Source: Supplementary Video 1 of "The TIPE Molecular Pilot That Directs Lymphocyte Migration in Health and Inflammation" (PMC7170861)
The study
The authors compare leukocytes from wild-type mice and from mice lacking the proteins TNFAIP8, TIPE2 or both, and test what these proteins do in cell movement with and without chemokines.

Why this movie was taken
It is the wild-type recording, paired with a similar recording of double-knockout T cells. CD4+ T cells purified from C57BL/6 mouse spleens were loaded into a collagen IV-coated Ibidi µ-slide and rested 30–45 min. The chemokine CCL21 was then added to the reservoir on the left side of the chamber (200 ng/ml). Single panel, greyscale: cells are bright spots on a dark background; the paper does not say what label, if any, makes them bright. Spinning disk confocal microscope, 10× magnification, one image about every 45 s; the printed clock runs from 00:00:00 to 00:56:22 (h:min:s). Scale bar 50 µm.

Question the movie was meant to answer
How do wild-type T cells move, in direction and speed, when CCL21 is supplied from one side?

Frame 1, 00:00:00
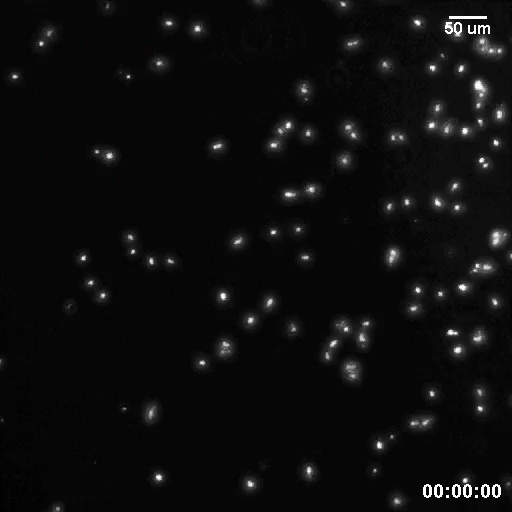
Splenic CD4+ T cells sit on collagen IV at the start of a test of whether they can read a chemokine gradient. Naive and central-memory T cells normally sense CCL21 through CCR7, a Gi-coupled receptor that helps guide them into and through lymph nodes. In other work, receptor signalling through PI3K and Rac builds actin at the side facing more chemokine, while RhoA and myosin II contract the rear, so the cell polarises and crawls. TNFAIP8 and TIPE2 bind phosphoinositides and are thought to help restrict these signals to the front. Both are present in these wild-type cells, which set the baseline for the double knockout.

The population looks largely unpolarised: most cells are compact and roundish, without a consistent long axis toward the CCL21 reservoir. A few are elongated or lobed; these could be touching cells, small clusters or larger single cells. Cells are already denser on the side away from the reservoir; this is a starting distribution, probably from loading, and not evidence of migration. The bright signal has no stated label, so it cannot be read as signalling activity. One frame cannot show whether cells are already crawling, or how far the gradient has formed.

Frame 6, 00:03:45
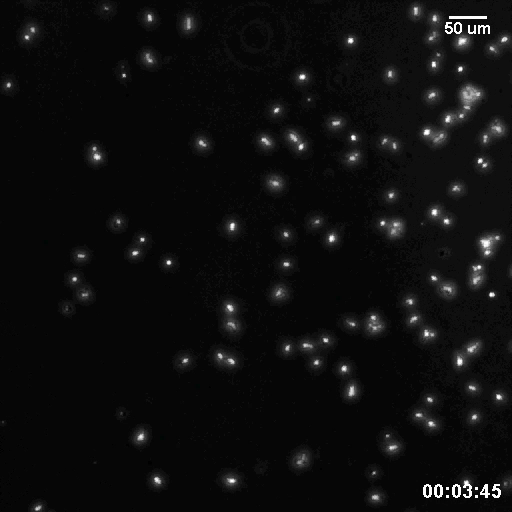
Many of the T cells are already crawling: displacement begins within the first 45 s, even though the cells still look compact. On the sparse reservoir side most cells move toward the CCL21 source, averaging about 3 µm/min of approach, and the quicker ones cover about 25 µm in 3.75 min (roughly 7 µm/min). That pace fits amoeboid crawling, probably with small actin-rich fronts that this magnification cannot resolve.

Direction is not uniform. The fastest cell in the field, a single compact mid-field cell, runs about 70 µm in the same time (18 µm/min), mainly across the gradient and away from the source. Others nearby move away or sideways too, close to cells heading toward the source, and a few barely move. Bulk flow carrying all cells together cannot explain this, though a weak drift could add to the bias. Movement toward the source suggests early gradient reading through CCR7, but CCL21-stimulated random motility or persistent movement begun earlier remains possible. On the denser side, cells meet, cluster and separate, which may interrupt straight runs.

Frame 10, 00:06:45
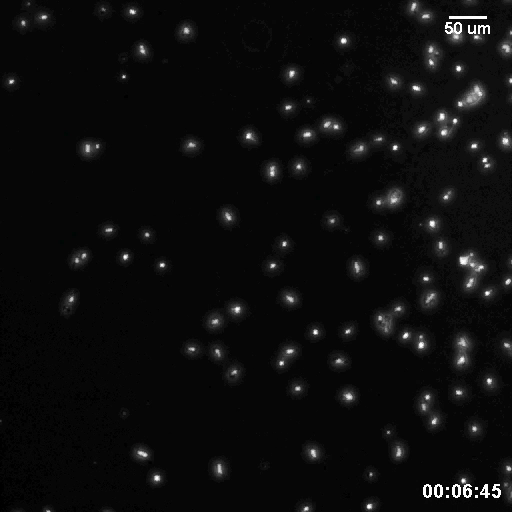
The T cells remain highly motile, but their migration is still only loosely oriented. Near the reservoir and in mid-field, several cells advance toward the CCL21 source at about 5–8 µm/min. Yet the fast mid-field runner keeps crawling obliquely away from it, covering a further 50 µm in 3 min (about 17 µm/min). Its sustained run, now almost 7 min long, shows persistent polarity without alignment to the source, and shows that speed and direction can be set separately. Probably CCR7–Gi signalling is stimulating motility generally, while the gradient across each cell is still too shallow, or too recently formed, to steer every front; motility that predates CCL21 is also possible.

Contacts are brief for many cells: several touching pairs separate and their members take different paths. On the denser side, a mottled body, either a small cluster or one large cell, leaves one neighbour and moves about 40 µm across the gradient to meet another cell, while a larger cluster stays in place.

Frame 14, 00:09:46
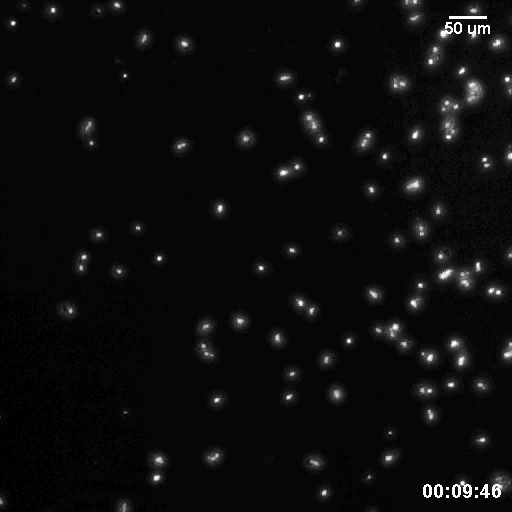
The T cells keep crawling without settling on a shared heading, so motility is still stronger than steering. Near the reservoir and in mid-field, several advance on the CCL21 source at about 4–6 µm/min. Two faster cells each cover more than 40 µm in 3 min (about 14 µm/min). One is the mid-field runner, now almost 10 min into its retreat from the source; the other crosses the gradient while gaining about 24 µm toward the source. Similar speeds on such different headings suggest that the motor machinery is active whatever the direction, probably because internal polarity outweighs a weak CCR7 bias.

Contacts keep rearranging. One mid-field pair separates to about 50 µm, while other cells converge. The mottled body that had crossed the gradient now moves about 30 µm away from the source as its former neighbour drifts the other way, without splitting. Another mottled body briefly spreads into a row of bright spots, so it is a small cell cluster. Transient adhesion could be redirecting cells, but chance encounters in a crowded region could look the same.

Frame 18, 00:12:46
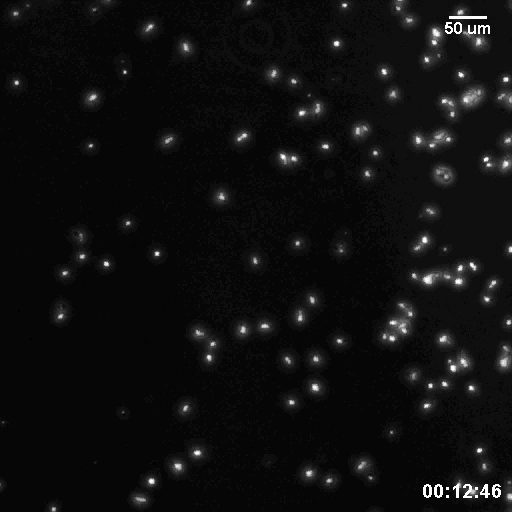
Steering stays partial and is no stronger overall near the reservoir. A loose group of about half a dozen T cells there nearly all shift toward the CCL21 source, the quicker ones at 6–9 µm/min, and one pair separates to advance. Yet across the reservoir half only 11 of 29 trackable cells gain more than 5 µm while 5 lose as much, and the mean approach, about 1.3 µm/min, matches that of the dense side. One fast cell realigns: the one that had been crossing the gradient turns and runs about 40 µm toward the source (14 µm/min), as expected if CCR7 input can reorient an active front.

Others do not. On the denser side the retreating mottled body goes a further 40 µm away from the source; near the reservoir one cell crosses the gradient and another retreats almost 30 µm. The long-running mid-field runner also keeps its heading, until it joins a dense-side cluster assembling from several converging cells.

Two other mottled bodies each resolve into two separating spots, showing that some such bodies are touching cells, while two neighbours lengthen a small dense-side cluster into a chain. Reversible adhesion, perhaps integrin-mediated, is one explanation; crowding is another.

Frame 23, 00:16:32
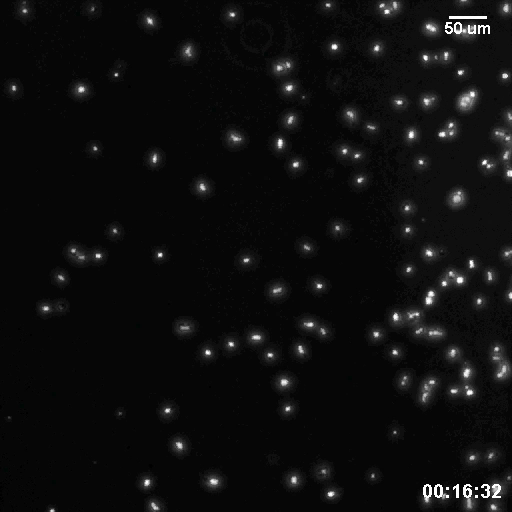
The T cells keep loosening their contacts and scattering, with a modest bias toward CCL21 that does not steer every cell. On the dense side, a cluster of roughly six to eight cells stretches, breaks into three parts and then disperses, although a passing neighbour joins one fragment. The chain that had just formed nearby also comes apart. This favours reversible, probably integrin-mediated adhesion or simple crowding over stable aggregation.

Across the reservoir half, only about half of the cells gain more than 5 µm toward the source in 3.75 min; the quicker ones gain 18–30 µm (about 5–8 µm/min), and the mean approach is only about 1 µm/min. Two neighbours there part: one advances about 25 µm, while the other, already retreating in the previous interval, runs about 50 µm obliquely away (about 13 µm/min). Proximity to the source therefore does not guarantee alignment. Persistent internal polarity probably still competes with CCR7 input.

The mottled body that had been retreating travels about 35 µm, mainly across the gradient, and compacts without splitting, so it is probably one large cell or a firmly held group rather than a loose cluster.

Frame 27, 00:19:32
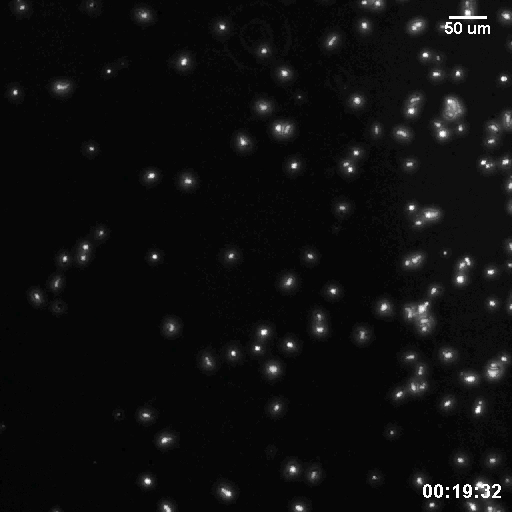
The T cells keep moving and regrouping, with CCL21 adding a partial bias. In the reservoir half 17 of 27 trackable cells gain more than 5 µm toward the source and only two lose as much; the quickest ordinary advances are about 20–28 µm in 3 min (7–9 µm/min). A mid-field cell runs obliquely toward the source at about 14 µm/min, while others move away by about 20 µm, so CCR7 input probably still competes with established polarity and contacts.

Contact does not always immobilise. On the dense side the mottled body that had retreated earlier has turned round: it elongates and crawls about 40 µm toward the source without splitting, then meets two smaller cells; it may be one large cell or a tightly joined group. Farther along that side, several neighbours converge into a compact cluster, while one bordering cell leaves toward the source. In mid-field, a cell switches from one touching partner to another. Clustering therefore alternates with dispersal, as expected of brief adhesion, perhaps integrin-based, or crowding.

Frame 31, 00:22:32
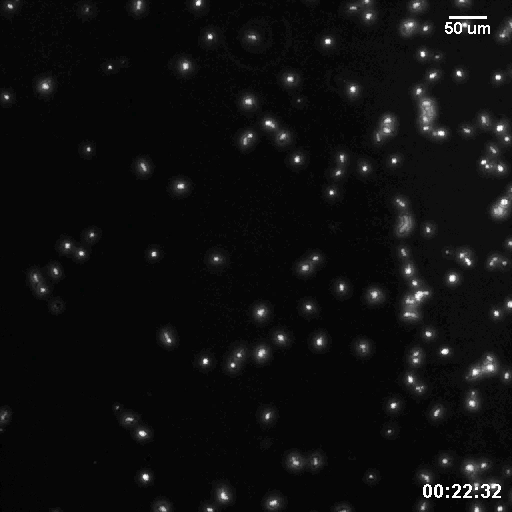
The dense-side T cells now shift toward CCL21 while still exchanging partners. The largest mottled cluster there moves about 35 µm toward the source as one unit (roughly 11 µm/min), so contact need not stop directed movement. Its neighbour farther along the dense side travels a similar distance, briefly merges with the two cells it had met, then leaves one behind.

Some mottled bodies are assembled from separate cells: one cell leaves its partner and joins a neighbour to form such a body, and a small cell then abuts it. Another mottled body resolves into two cells. This supports reversible adhesion or crowding, though some compact bodies could still be single large cells.

In the reservoir half, several cells advance 15–30 µm, the fastest at about 11 µm/min, while others barely move. A mid-field cell runs about 30 µm obliquely away and meets another, and a touching pair nearby separates to almost 50 µm across the gradient. CCR7 probably biases headings without overriding each cell's own polarity.

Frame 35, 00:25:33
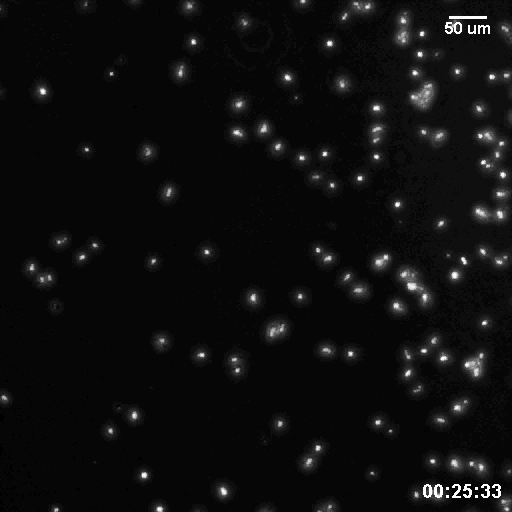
The T cells still migrate with only a partial bias toward CCL21, and their fastest run lies mainly across the gradient. On the dense side the mottled body that turned toward the source earlier travels about 55 µm in 3 min (about 19 µm/min), gaining roughly 30 µm toward the source and picking up a small cell on the way without stopping. High motor output thus does not require close alignment, although this body has now gained ground on the source in three successive intervals.

The largest dense-side cluster now shifts about 20 µm, almost entirely across the gradient, so cluster travel does not hold one heading. Near it, one mottled body releases a cell, and another at the far edge stretches and separates into parts.

Elsewhere many cells advance 12–25 µm toward the source, while some mid-field cells retreat about 15–20 µm. Two mid-field cells meet within 45 s and remain touching; a pair near the reservoir meets, then parts to about 35 µm. Contact lifetime therefore varies, consistent with weak, reversible adhesion or chance crowding.

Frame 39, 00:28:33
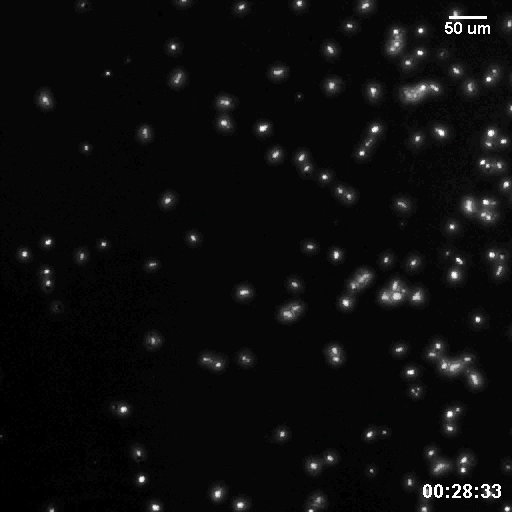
The T cells stay motile, and CCL21 still biases rather than dictates their headings. The fastest clear single-cell run is a reversal. A cell in the reservoir half crawls about 45 µm obliquely away from the source (15 µm/min), advancing at every step; it is probably the same cell that had gained some 150 µm toward the source over the preceding 19 min and met, then left, a neighbour shortly before turning. Contact could have repolarised it, or it may have lost its CCR7 bias for another reason. Others there approach by 20–28 µm, while one mid-field cell moves about 30 µm across the gradient. Proximity to CCL21 thus does not ensure alignment.

Crawling also drives partner exchange. In mid-field, one cell meets and touches a neighbour, while two cells farther from the source converge and stay touching. On the dense side, the travelling mottled body elongates, sheds a small cell at its rear and picks up another in front while moving about 30 µm obliquely toward the source. An adjacent chain compacts and releases a cell. These swaps fit weak, reversible adhesion or crowding, though one mid-field mottled body travels about 30 µm away from the source without splitting.

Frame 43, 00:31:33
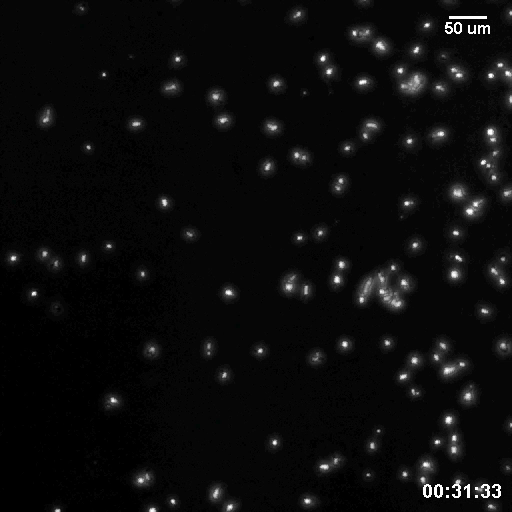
The T cells keep steering and contact partly decoupled: CCL21 biases some headings while partners are traded quickly. The fastest clear run passes straight through a contact. A mid-field cell that was already running when it met a partner leaves it and crawls about 60 µm obliquely in 3 min (about 20 µm/min), gaining roughly 35 µm toward the source, while the cell it left is joined by a neighbour moving away from the source. Touching neither started this run nor stopped it.

Near the reservoir, a touching pair splits to about 50 µm apart. One member advances obliquely and the other turns away, so similar surroundings still give opposite polarity.

On the dense side, the travelling mottled body and a neighbouring cluster converge into a larger arched assembly, though one cell escapes and meets another. Elsewhere, one mottled body visibly forms from two cells, and another breaks apart, with part of it joining a nearby cell. This again favours reversible, perhaps integrin-mediated adhesion, or crowding. The arch must persist before it counts as stable aggregation.

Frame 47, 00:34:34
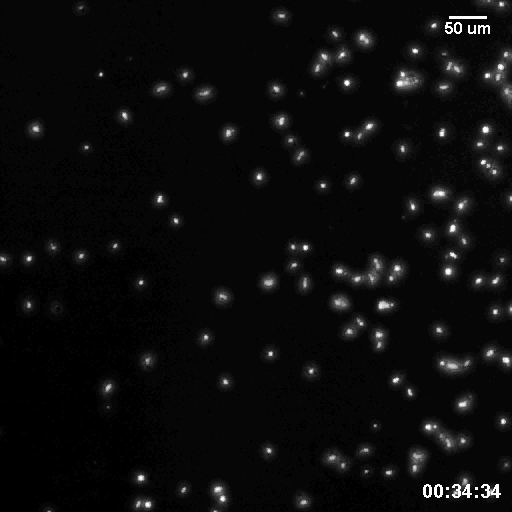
The arched assembly fails the persistence test: its T cells start coming apart within 45 s and scatter, so it was not a stable aggregate. Two mottled bodies round up. One, almost certainly the travelling body that had crawled into the arch, sheds a small cell and resumes its course, moving about 30 µm toward CCL21, while the other compacts almost in place. Remaining members link loosely with a neighbouring pair. The larger cluster farther along the dense side persists, so contact lifetimes still vary, as expected of reversible adhesion or crowding.

The fastest clear run now aligns fairly well with the source: a dense-side cell crawls about 55 µm obliquely toward it (18 µm/min), until it meets and stays beside another. In mid-field, a mottled body releases a cell and advances about 30 µm, while a nearby pair separates to about 40 µm apart, one member approaching and the other retreating. Near the reservoir, headings remain mixed, and one cell leaves its partner to join another across the gradient. CCR7 probably biases polarity without overriding each cell's own persistence.

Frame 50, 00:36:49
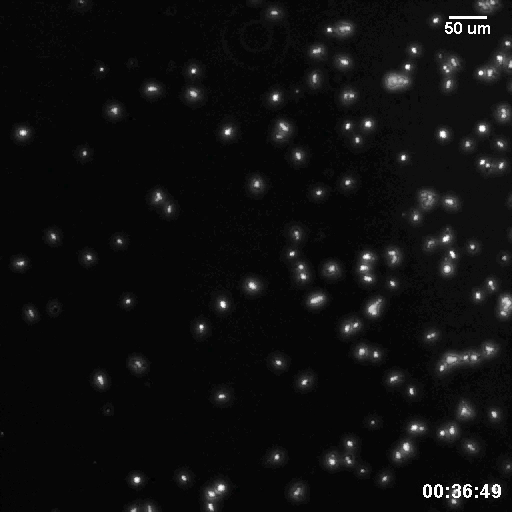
The T cells continue to add and shed contacts, and headings on the dense side lean toward CCL21. The long-lived cluster there lengthens: two neighbours farther from the source each crawl about 22 µm toward it, linking up behind the cluster in a chain roughly 65 µm long. Probably the cluster slows while cells behind it catch up, so joining need not mean cell-cell attraction; weak adhesion remains possible.

The rounded body that left the arch travels a further 32 µm or so toward the source (about 14 µm/min) intact, so it is one large cell or a firmly held group. The arch's other remnants loosen into a row of three spots and separate cells.

In mid-field, two cells visibly meet to form a mottled body, while a trio nearby disperses. Near the reservoir, several cells advance 13–17 µm; one runs about 31 µm obliquely forward (14 µm/min), but others retreat 10–12 µm. CCR7 steering therefore still looks partial.

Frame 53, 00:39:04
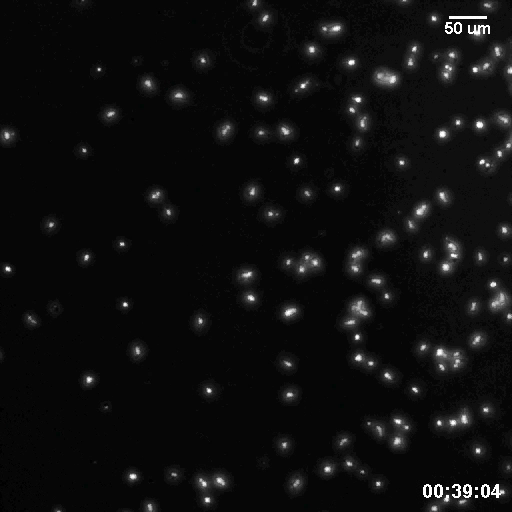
Motor output and steering remain separable in these T cells: the fastest clear runs have similar speeds but different headings. One mid-field cell crawls about 42 µm obliquely toward CCL21 (roughly 18 µm/min). The rounded body that left the arch keeps its pace, covering about 37 µm mostly toward the source (16 µm/min) and staying intact. A third, nearer the reservoir, runs about 38 µm almost directly away (17 µm/min), gaining ground at every step. That steady retreat fits persistent internal polarity outlasting a weak CCR7 bias, while the rounded body shows equally persistent motion that happens to be, or has become, aligned. Nearer the reservoir, several cells advance 15–20 µm, while one retreats a similar distance and another crosses the gradient.

The dense-side chain was brief. Its rearmost cell detaches within 45 s and the rest fold into a compact group, so the cluster lasts while its membership and shape change. In mid-field, a mottled body resolves into two cells, one advancing about 30 µm, while another cell joins a touching pair, again consistent with weak adhesion or crowding.

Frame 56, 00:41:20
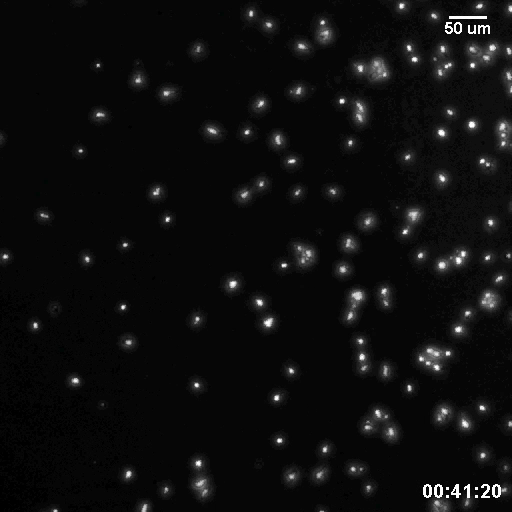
The T cells lean more clearly toward CCL21 this time, on both sides of the field: mean approach is close to 3 µm/min near the reservoir and on the dense side alike. Near the reservoir, several cells advance about 14–20 µm in 2.25 min (6–9 µm/min); only a few hold position or retreat, one by about 9 µm. The rounded body that left the arch, now in mid-field, runs a further 32 µm obliquely toward the source (14 µm/min). Yet the fastest clear run, roughly 44 µm (19 µm/min), lies mainly across the gradient. That cell dims midway, probably as it leaves the focal plane, then meets a neighbour, so CCR7 bias and speed still appear separable.

The long-lived dense-side cluster stretches onto a nearly stationary cell ahead of it, then compacts with that cell included. This supports the idea that cells can join by catching up with slower ones, with or without adhesion. Nearby, a row of three resolves into a mottled pair and a separate cell. Near the reservoir half's far edge, one cell leaves a trio across the gradient while another moves into its place.

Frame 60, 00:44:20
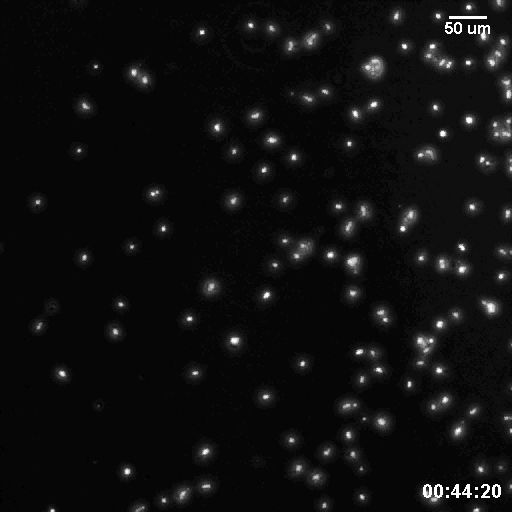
The dense-side T cells let go of one another while others advance on CCL21, so motility is again dissolving contacts faster than it builds aggregates. The six-or-so-spot cluster breaks into a smaller core and loose cells within about 90 s, a nearby trio disperses, and toward the reservoir a mottled body resolves into two cells. A rounded mottled body instead takes a neighbour into its outline, so joining continues too.

The fastest clear run belongs again to the body that left the arch. It passes a mid-field neighbour without visibly joining it and advances at every step, covering about 50 µm (17 µm/min) mostly toward the source, while that neighbour retreats about 10 µm. Its motion was already fast before the encounter, so separation did not trigger it. A mottled body crawls about 43 µm almost straight across the gradient, briefly touching another cell without stopping.

Nearer the reservoir, several cells gain 15–20 µm, others hold position, and one retreats about 9 µm. Another approaches quickly, then slows once it touches a neighbour, consistent with weak adhesion or obstruction. CCR7 bias still looks partial.

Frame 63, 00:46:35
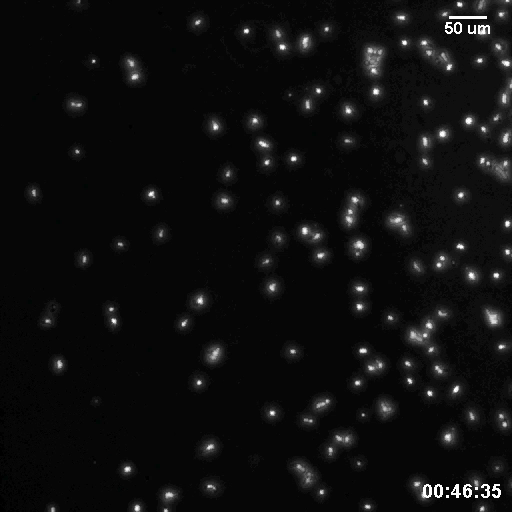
The T cells still build similar speed on opposing headings, so CCL21 steering remains partial. In mid-field, a mottled body crawls about 35 µm almost straight toward the source (15 µm/min), while a cell ahead of it travels a similar distance obliquely away, bringing them close together. Near the reservoir, several cells gain only 10–16 µm; others stay nearly still and one retreats about 12 µm.

Contacts keep loosening. A crescent-shaped mottled body resolves into two cells about 26 µm apart, and a pair splits to roughly 42 µm as one member advances about 28 µm. The rounded body that had taken in a neighbour elongates into rows of spots, favouring a tightly held group over one large cell. Conversely, the body that left the arch, compact and bright at the start, becomes mottled and elongated while advancing about 32 µm without gaining a cell. It has switched between these looks before, so mottling alone does not prove clustering; focus or shape change probably contributes. The core left from the broken cluster persists, with a neighbour catching up.

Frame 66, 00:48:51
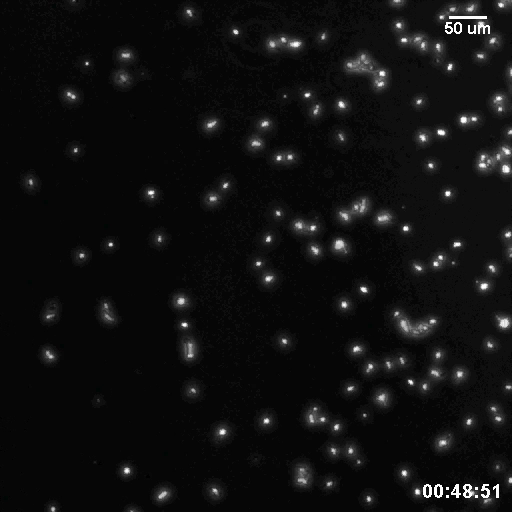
The T cells now build contacts mainly by catching up with one another as the bias toward CCL21 continues. On the dense side, the core of the broken cluster advances about 16 µm onto a cell that hardly moves, while cells behind it close in, producing a crescent roughly 55 µm across. Slowing or adhesion on contact could explain this; like the earlier arch, it must persist before it counts as stable.

On the reservoir side of mid-field, the mottled body that left the arch runs another 33 µm toward the source (14 µm/min), then slows as it nears a nearly stationary cell, consistent with obstruction or weak adhesion. Beside them, another cell advances about 24 µm, yet one farther along the reservoir half crawls about 26 µm obliquely away, gaining at every step. CCR7 steering therefore remains partial.

Contacts also dissolve: a mid-field mottled body advances and leaves a cell almost in place, ending about 29 µm apart. Closer to the source, two touching cells instead merge into one mottled outline, confirming that some such bodies are pairs.

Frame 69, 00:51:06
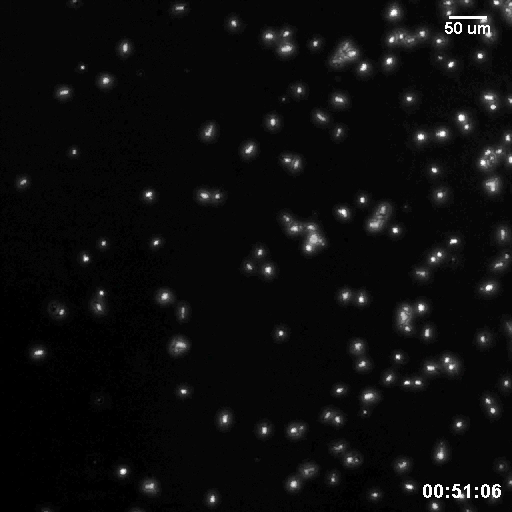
The T cells again outlast their aggregates: the crescent fails the persistence test. Its trailing cells loosen within 45 s, and by the end two stand apart from a compact core lying across the gradient. Another dense-side cluster advances about 25 µm toward CCL21 as one body, shedding two cells, so contact and directed travel coexist.

In mid-field, a bright cell or tight group stretches toward its neighbour, joins it, then moves against a nearby pair. It covers about 33 µm toward the source (15 µm/min), while a small cell joins from the source side. Nearby, part of a mottled body moves away from the source to merge with another, leaving a small cell behind. Assembly from opposing headings fits encounters plus weak adhesion better than CCR7 steering alone.

Elsewhere, one mottled body resolves into two cells, and another divides, part joining a neighbour as the rest advances. Near the reservoir, several cells gain 10–22 µm, while a few shift across the gradient or slightly back, so the bias remains partial.

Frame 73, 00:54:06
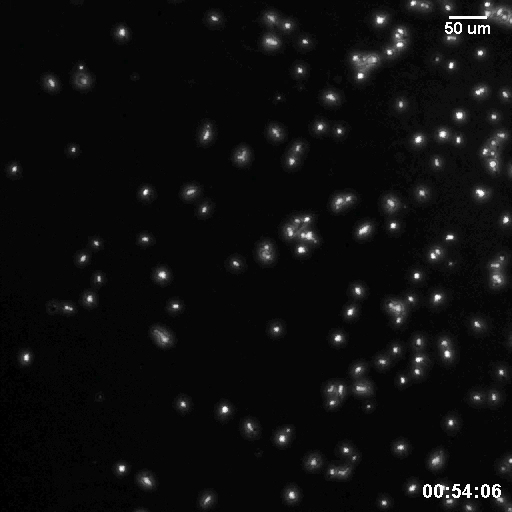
The T cells can switch quickly from pausing to running. The dense-side cell that made the fastest run around 00:33 has hardly moved for the past 13 min; it still creeps for the first 90 s, then crawls about 30 µm toward CCL21 in the next 90 s (roughly 20 µm/min). It had touched neighbours early in its pause, but for the last several minutes its nearest neighbour has been some 25–30 µm away, so release from a contact does not explain the restart; spontaneous repolarisation or regained attachment are possible. Near the reservoir, another cell saves about half of its 30 µm advance for the last 45 s, ending against an almost stationary small cell.

Steering remains partial: one reservoir-side cell crosses the gradient by about 27 µm, and a dense-side cluster shifts about 30 µm away from the source onto a neighbour. Cluster travel therefore need not follow CCL21.

The mid-field assembly persists and compacts, whereas a mottled body beside it splits into parts about 50 µm apart. Two of a nearby trio merge as the third advances. The crescent's core survives but sheds a small cell, again fitting reversible adhesion or crowding.

